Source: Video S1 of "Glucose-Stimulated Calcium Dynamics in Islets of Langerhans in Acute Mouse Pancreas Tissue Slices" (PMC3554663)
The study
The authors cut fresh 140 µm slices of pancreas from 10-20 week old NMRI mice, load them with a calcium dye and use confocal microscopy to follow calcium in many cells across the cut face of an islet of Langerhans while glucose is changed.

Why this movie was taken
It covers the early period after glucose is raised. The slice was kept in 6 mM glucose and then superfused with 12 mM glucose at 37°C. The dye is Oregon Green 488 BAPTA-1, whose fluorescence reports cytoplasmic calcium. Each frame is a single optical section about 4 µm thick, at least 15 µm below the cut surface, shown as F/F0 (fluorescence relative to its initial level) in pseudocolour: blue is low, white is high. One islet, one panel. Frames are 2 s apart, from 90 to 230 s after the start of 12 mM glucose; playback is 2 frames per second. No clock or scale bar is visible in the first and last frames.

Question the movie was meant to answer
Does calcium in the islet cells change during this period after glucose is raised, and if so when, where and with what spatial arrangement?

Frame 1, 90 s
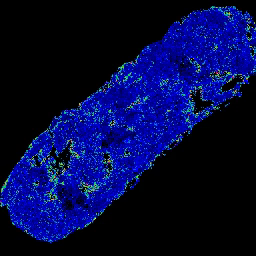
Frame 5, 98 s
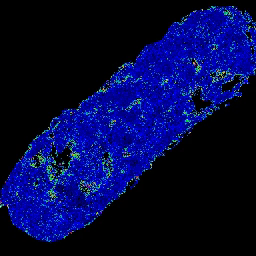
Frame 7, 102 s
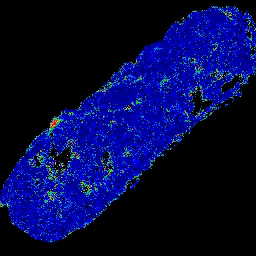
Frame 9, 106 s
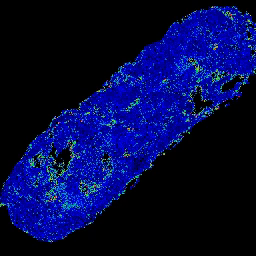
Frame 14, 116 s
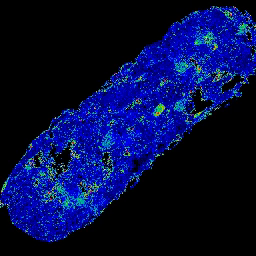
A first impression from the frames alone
The first interior responders are patches already ramping upward at 90 s. Three patches start below their neighbours, climb without a pause to the common level by about 102 s, and continue above it in the same places at 106-126 s. If F0 was averaged over early frames, a cell already rising would look low at first, so the dip may really be a slow ramp of more than 10 s before activation. A true dip from glucose-fuelled ER uptake is the other reading. Either way, these places are marked before any cell is visibly active. A slow focus change in these areas is possible, but would not obviously predict where activity starts.

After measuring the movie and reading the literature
Early dark patches reflect baseline chosen during ramp
In one mouse islet movie, three patches look dim at first because the baseline appears to have been averaged over the first 20 seconds shown, while their signal was already rising; the slow rise is real in the pixels, but the dip is not evidence of falling calcium.

When glucose is raised, cells in an islet switch on at different times. The first reader saw three interior patches that began darker than their surroundings and climbed into places that later glowed, and asked whether the darkness was a true calcium dip or a cell already rising. What follows concerns three patches in one islet. Raw fluorescence, a pre-glucose baseline, a SERCA inhibitor and other islets are not available, so the cause of the rise is untested.

The patches are there. At a strict cut exactly three regions are dark, and 3 of 3 later rise; at a looser cut 2 of 5 never do. They climb at 0.75-1.32 colour levels per 10 s while the rest of the islet is flat. They are among the first interior places to rise, but not the only ones: they are 3 of 9 early regions, and 4 of those 9 do not start dark.

The darkness is best explained by the baseline. If a frame is part of the baseline, its own noise is partly divided out; later frames all share the baseline's noise. The correlation steps at frame 12 in 8 of 8 islet blocks, as in 40 of 40 simulations with a baseline from frames 1-11 and 1 of 40 with a pre-movie baseline. The match is not perfect: correlations inside the window stay positive where the simulation gives negative ones, and displayed tile means are not uniform. I attribute this to compression and colour steps, untested. No ER uptake is needed, though a fall before 90 s cannot be ruled out.

The claim that these places are marked before activity is mostly circular. Lowness correlates weakly with onset over all tiles (rho 0.23), and still at 114 s or later (0.14), but not at 118 s or later (0.05).

What remains is a slow rise. No lateral shift is measurable, and 2 of 3 patches later oscillate with distant islet tissue, so I infer slow calcium entry in or near coupled cells. The third does not oscillate with the islet, a nearby spot elsewhere falls meanwhile, and out-of-plane light or focus change remains possible.

The source paper reports scattered early groups and slow transient responses, but marks other regions as first. Its panel labels differ from the movie clock by about 48 s, by eye. First responders and gradual recruitment are described in later work. This is a modest early rise made to look like a dip by its baseline; raw fluorescence from 6 mM glucose onward would settle when it began.

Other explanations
1. True fall from ER uptake. For: proposed by the first reader; nothing here tests it directly. Against: with F0 inside 90-110 s, a low value says nothing about the 6 mM level. Recovery from a dip before 90 s cannot be excluded. Probability 0.05.

2. Local focus change or tissue movement. For: a spot near (141,162) falls at -0.58 levels/10 s as these rise. Against: no measurable lateral shift (axial shift is not tested), three separate patches rise, 2 of 3 later oscillate with the islet. Probability 0.12.

3. Blurred light from cells activating above or below the plane. For: smooth, modest rise; C never oscillates with the islet. Against: section about 4 µm. Not testable in one plane. Probability 0.15; still calcium, but not in these cells.

4. Early lowness independently predicts early activation. Over 224 tiles rho = 0.23 (p = 0.0004), over 213 with onset at or after 114 s rho = 0.14 (p = 0.04); both go against my reading, though small. At or after 118 s it is 0.05 (n = 198, p = 0.48), at or after 124 s -0.02 (n = 183). Only 12 of 28 early tiles and 5 of 9 early regions start dark. Probability of real predictive value 0.07.

5. Noise or bleaching alone. Bleaching lowers F; slopes are about 6-10 MAD-sd above the islet median. Probability under 0.02.

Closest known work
Nearest: PMC3554663 (source, opened). Same islet, scattered group activation and a slow transient class. What is left as new: these three slow ramps, absent from its Fig 2B map, and the baseline window behind their dark start.
PMC9506623 (opened, passages): first-responder beta cells in small clusters, isolated islets recorded before and after glucose. No pre-activation ramp or dip in the passages read.
PMC6624746 (opened, passages): slices; gradual recruitment during activation.
PMC9829482 (opened, passages): initial-phase transients of tens of seconds and delays between groups; a slow rise fits that scale.
PMC8988149 (opened, passages): activation delays scored by hand; no ramp in the passages read.
PMC3855743 (opened, passages): plateau voltage and calcium; no ramp found.
PMC8032960 (opened, passages): choice of F0, including an initial segment, strongly changes event detection in other cells. Same class of problem, not this dip.

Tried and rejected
- First noise test used pixels picked for low early variance, which could create a step. Repeated without selection, with simulations, then by blocks.
- Keyframe explanation: no second comparable step in lag-2 correlation.
- Cell D (160,108) as a control for the baseline rule: dropped as weak. It looked low in a small disc (1.9-2.6 before frame 10) but only slightly low, 2.36, in its connected region.
- True fold change: display limits unknown.
- Early lowness as predictor: fails away from the baseline window.
- Repeat in Video S2: plateau only.
- Literature searches for a ramp or initial dip found no direct match in openly licensed papers; a check found PMC8032960.

